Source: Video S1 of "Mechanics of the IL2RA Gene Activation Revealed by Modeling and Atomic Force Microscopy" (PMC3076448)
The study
The authors combine computer modelling of DNA shape with atomic force microscopy (AFM) in liquid to study the promoter region of the human IL2RA gene, as naked DNA and with bound proteins or nucleosomes.

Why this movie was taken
It is one of three time-lapse recordings of single naked DNA molecules. A 1290 bp linear PCR fragment of human IL2RA (−869 to +421 around the transcription start site; about 460 nm at 0.36 nm per bp) lies on mica in aqueous buffer (10 mM Tris-HCl, 0.1 mM NiCl2), held loosely enough to move. No protein was added. Tapping-mode AFM; there is no fluorescent marker, and the colour scale is presumably surface height (brighter = higher). Each image was scanned top to bottom, one every 37 s, at room temperature. The original scan window was 1 × 0.25 µm; the frames may be a crop. No clock, scale bar or position labels are visible in the supplied frames. The file has more frames than the few minutes shown in the paper's figure would need, so the real time per movie frame is uncertain.

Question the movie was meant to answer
Does the shape of a single promoter DNA molecule change over time in liquid, and if so, where along it and how?

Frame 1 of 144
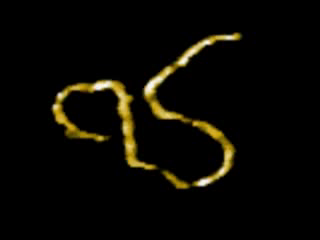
The system is one double-stranded DNA molecule, 1290 bp of the human IL2RA promoter region. In T cells this region controls production of the IL-2 receptor alpha chain, and its shape can affect how transcription factors and nucleosomes engage it. Here it carries no added protein, so its shape should reflect intrinsic curvature and stiffness, thermal motion and adhesion to mica. Nickel ions probably bridge its phosphates to the negatively charged surface weakly enough for segments to detach and slide. DNA typically has a persistence length near 50 nm, so this roughly 460 nm molecule should bend gently at many places. The experiment asks whether some sequences bend or move more than others.

The molecule now lies open and serpentine, with two free ends and no crossing. One end curls into a hook, which leads over a tight arch into a nearly straight stretch, a sharp elbow, a broad loop, another tight bend and a fairly straight terminal arm. The tight bends could be intrinsically curved or flexible sites, or shapes trapped by the surface; one frame cannot say. The thin or interrupted spots in the loop probably reflect low measured height or motion during scanning, rather than strand breaks. Nothing identifies which end is upstream.

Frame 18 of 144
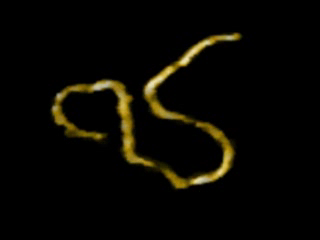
The DNA is still essentially in its starting shape, and the small shifts now visible are drawn rather than recorded. Outline and brightness pass smoothly and evenly toward another shape, without the jumps expected of separate scans, so these frames are probably a computer morph between two AFM scans. They show where the later scan differs, not when or how fast the duplex moved.

The difference is local. The elbow apex has shifted about 6 nm toward the arch, if the visible contour is the whole fragment, and the strand beyond it edges into the broad loop, while the long terminal arm and the bend at its base barely change. Most contacts with the mica therefore seem to hold, and a few weak nickel bridges near the elbow have probably let go under thermal motion; tip drag or drift within a scan could also contribute.

The thin stretch beyond the elbow fills in because signal from the later scan is being added there. That scan evidently found duplex where the first nearly lost it, which favours poor recording over a strand break. Intrinsic flexibility at the elbow remains untested.

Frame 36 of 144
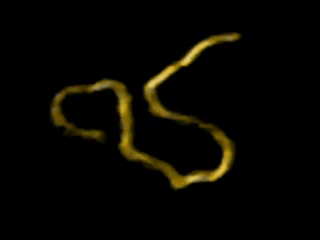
The DNA is still shown passing between two recorded shapes, and the elbow is where they differ most. Its apex is now drawn about 6 nm nearer the arch than at frame 18, if the visible contour is the whole fragment. It is no gentler than before: its broad look comes from two overlaid strand positions. The straight segment before the elbow shortens and the segment beyond it lengthens, while the arch and the next sharp corner hold their places.

The scan being approached therefore has its elbow on a different stretch of duplex, some tens of base pairs closer to the arch. That fits a few phosphate contacts releasing and re-forming under thermal motion better than a kink fixed to one sequence, although a flexible region could let the bend wander. The even pace is the morph's and gives no rate.

The hook dims more than the strand as a whole, although its path barely moves, so the later scan probably recorded less height there. The terminal arm keeps its course.

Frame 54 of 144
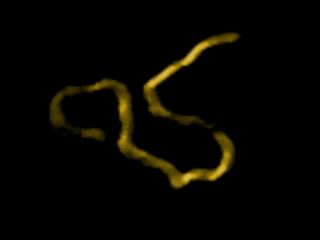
The DNA keeps its fold in what appears to be a second recorded scan, reached near frame 49, where the morph comes to rest. Two short stretches are poorly recorded, probably because they are the most loosely held. The strand between the terminal arm and the far turn of the broad loop thins and sags slightly into the loop, then drops out for roughly 5–10 nm just before that turn. The stretch behind the hook's tip nearly vanishes too. The duplex is unlikely to have broken, since the strand on either side of each gap stays in place. More likely, weakly bridged segments moved under the tip. Both run close to the scan-line direction, so few lines sample them and a brief movement could erase them; poor height tracking is another explanation.

The gaps look steady from frame 49 to 54 only because the display lingers near one scan, so this is a single observation of each. The elbow completes its shift, ending about 16 nm nearer the arch than at frame 1 if the visible contour is the whole fragment. The terminal arm keeps its direction and the bend at its base.

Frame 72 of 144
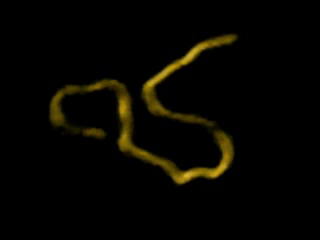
The DNA adds no new observation here, because the frames again pass evenly from one recorded shape toward another. The faint strand beside the far turn brightens and its sag straightens, so the later scan evidently recorded duplex across the gap. This supports poor recording or brief motion under the tip over a break, but the molecule was not watched recovering. The stretch behind the hook's tip stays faint, so weak hold or low measured height there probably recurs in the later scan.

The corner at the base of the broad loop is drawn inward by about 3–4 nm, if the visible contour is the whole fragment, and loses its outward bulge. A few contacts there probably released between scans and let bending stiffness ease the strand. The gradual pace belongs to the morph. The elbow barely moves and the arm's tip retreats by only about 2 nm, so the rearrangement remains local.

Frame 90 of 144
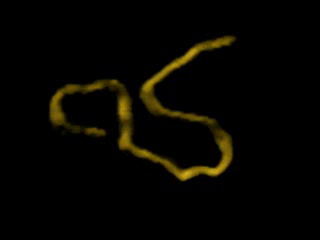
The DNA now reads as a continuous duplex through the far turn, as the display nears another recorded scan. A faint, broad strand joins the turn to the stretch leading back to the terminal arm, so the earlier gap was most likely a recording loss rather than a break. Its remaining dimness suggests that this segment is still loosely bridged or poorly tracked. The stretch behind the hook's tip has hardly changed and is still far fainter than the rest of the strand, so poor hold or low measured height there is lasting rather than momentary.

The corner at the base of the broad loop is drawn inward by about 3–4 nm more, if the visible contour is the whole fragment, and shifts slightly toward the far turn. It remains a distinct bend, so a local preference to bend or persistent surface contacts could be holding its shape.

The terminal arm is not completely fixed: its tip retreats by about 2 nm. This could be slight sliding along the arm. The hook barely moves, arguing against uniform drift, but scan distortion remains possible.

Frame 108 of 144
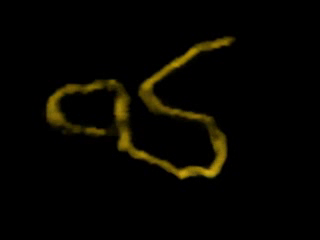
The DNA reaches what appears to be a third recorded scan near frames 98–100, and there it is still an open molecule. The duplex is continuous through the far turn, the base of the broad loop carries two separate bends, one at the base corner and one beside the far turn, and the hook's free end lies roughly 10 nm clear of the neighbouring straight strand, if the visible contour is the whole fragment.

After that the display starts toward a different shape. The far turn is drawn in by about 4–5 nm and the outer bend of the hook moves out about 3 nm, while the terminal arm's tip and the hook's bright end segment hold nearly still. Uniform drift cannot explain such a pattern. Weak nickel bridges probably released around the loop and hook, letting thermal motion and bending stiffness shift the duplex, but the onset reflects the change of scan and gives no rate.

The very faint, even signal that now fills the space between the free end and the strand, and the brightening behind the hook's tip, both begin with this new blend. They are therefore not evidence that the end is extending.

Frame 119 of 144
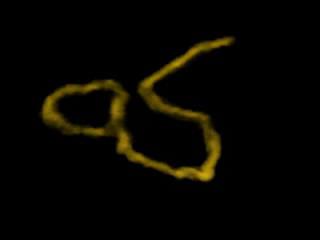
The DNA is shown moving evenly toward a shape with a narrower broad loop and a more extended hook; only the direction of change carries information about the molecule. The far turn is drawn in about 5 nm more, if the visible contour is the whole fragment, the hook's outer bend moves out about 4 nm, and the straight stretch bows about 4 nm into the hook above the better-anchored elbow. Between scans, contacts along these stretches probably released and let the duplex bend between more firmly held places.

The two bends at the base of the loop change differently. The base corner flattens, while the bend beside the far turn broadens and becomes the highest spot along the loop. Curvature is therefore being lost at one site and concentrated at its neighbour.

The gap at the hook's free end now looks bridged, but the bridge is an even veil about half as bright as duplex, as expected when an image with strand there is faded in over one without. It does not show contact in progress. The bowing strand does bring the two closer, and like charges and the absence of protein give no reason to assume stable attachment.

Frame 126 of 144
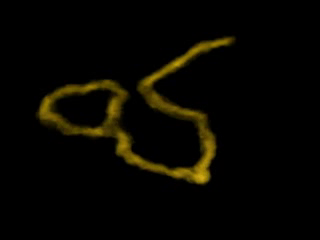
The DNA is drawn still narrowing its broad loop while its hook extends the other way, perhaps because a little duplex slipped from loop to hook past the elbow between scans. If the visible contour is the whole fragment, the far turn draws in about 4 nm, the hook's outer bend moves out about 3 nm and sharpens, and the straight stretch bows about 3–4 nm further into the hook. These steps are as even as those before them, so they add no new time point.

Elbow and terminal arm hold. The elbow and far turn lie at nearly the same scan height, yet mainly the far turn moves, so a line-by-line shift cannot explain everything. Local release of nickel bridges with bending between held places remains an alternative to slippage.

The junction at the hook's end is dim because two images are being mixed there, so its brightness cannot tell a crossing from side-by-side proximity. At the base of the loop the original corner has nearly flattened, and the raised, rounded spot is the neighbouring bend beside the far turn, shifted about 4 nm toward the elbow. The bend at that site persists while moving, so it is probably not held by one fixed set of surface contacts.

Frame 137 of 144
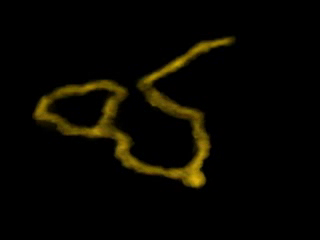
The DNA is drawn with the bend beside the far turn rounding into a compact knob, as the broad loop keeps narrowing. If the visible contour is the whole fragment, the knob moves about 5 nm toward the elbow and slightly outward, and now sits outside the loop beyond a pinched neck. It is higher than the adjoining duplex, but that bend was already about as high before it broadened; what is new is its width. A tight fold or tiny loop the tip cannot resolve, or an attached particle, could look like this. A fold costs much bending energy, so surface contacts or a locally flexible sequence would have to help hold it.

The far turn draws in about 5 nm, while the stretch from elbow to knob bows outward, its old corner now gone, and the hook's outer bend advances about 4 nm and sharpens. The terminal arm and elbow hold, fitting release between held places, perhaps with slippage. The junction at the hook's free end brightens to match the highest parts of the hook, so the shape being approached probably has the end on or beside the strand. The steady pace is still that of the morph.

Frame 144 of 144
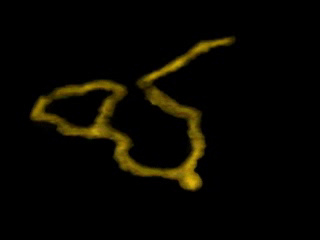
The DNA ends in a clearly rearranged shape, at or close to another recorded scan. In these last frames the far turn draws in about 4 nm and the straight strand bows about 3 nm further into the hook, if the visible contour is the whole fragment. Compared with the third scan, near frame 98, the path from the arm's base bend to the elbow is about 40 nm shorter and that from elbow to hook end about 40 nm longer, while the total is nearly unchanged. Roughly 100 bp of duplex have therefore probably slipped past the elbow, which keeps its place on the mica but not on the sequence.

The knob is rounder on a narrower neck and about 14 nm across against 8 nm for the strand. Because no contour is missing elsewhere, a fold holding much duplex is unlikely; a small fold or an attached particle remains possible.

The hook's free end now meets the bowed strand at a distinct height peak, about twice the typical hook strand. This fits overlap or duplexes packed side by side, without showing that they bind. The terminal arm holds. Surface contacts plus thermal bending can explain these changes; one unoriented molecule cannot map them to promoter sites.

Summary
One protein-free IL2RA promoter fragment lies on mica in buffer, probably held by weak nickel bridges between its phosphates and the surface. The smooth motion is not a recording: outline and brightness change at constant rates that switch near frames 49 and 98–100. The file is therefore probably a computer morph between four AFM scans, shown near frames 1, 49, 98 and 144. Only these four shapes are data; if they are consecutive scans they span about 2 min.

The first scan shows an open serpentine with a hooked end, an elbow, a broad loop and a straight terminal arm. In the second, the elbow lies about 16 nm nearer the arch and a short gap appears beside the far turn. The third shows duplex across that gap, so a break is unlikely, and the hook's free end is still separate. In the fourth, the loop is narrower, the hook extends outward and its end meets the bowed strand, and a knob stands at the loop's base. Total contour stays within about 3%. Distances assume the whole fragment is visible.

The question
Partly answered. The shape clearly changes in liquid, and unevenly along the molecule. Between the first two scans the main path change is at the elbow. Between the last two the far turn retreats about 22 nm, the hook's outer bend advances about 16 nm, and about 40 nm (roughly 100 bp) of path moves from the loop side of the elbow to the hook side. That favours slippage along the contour as well as local bending. The arm stays nearly straight and the bend at its base persists, which argues against uniform drift. The movie cannot say whether mobile sites are flexible sequences or merely weakly held, because the ends are unoriented, tip drag is possible, and only one molecule is shown.

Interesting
1. The hook's end meets an internal strand, enclosing roughly 180 nm (about 500 bp) of duplex. The two are about 10 nm apart in the third scan; in the fourth the junction is about twice as high as the typical hook strand. The dim bridge between is produced by blending. Overlap or side-by-side packing would fit. I am confident they come close, but not that they bind. Longer recordings and varied nickel would test this.

2. The knob arises at the bend beside the far turn, not at the base corner, which flattens. It is broader but no higher than that bend was before. It lies about 190 nm along the contour from the terminal arm's end. Two companion recordings of the same fragment also show a knob or small spur, about 175 and 200 nm from one end, and in one it lasts through several scans. This hints at a site prone to fold, but the ends are unlabelled and the match could be chance. Confidence is low; end-labelling and calibrated heights would help.

3. The elbow slides along the sequence while the bend at the arm's base stays put, so the latter may be intrinsically curved or better anchored. In other AFM work in solution, DNA generally bends as a uniform rod with a persistence length of 56 nm [PMC4267637], so a persistent tight bend deserves a test. Confidence is low to moderate. Averaging curvature over many end-labelled molecules, with altered sequences and surfaces, would separate these.

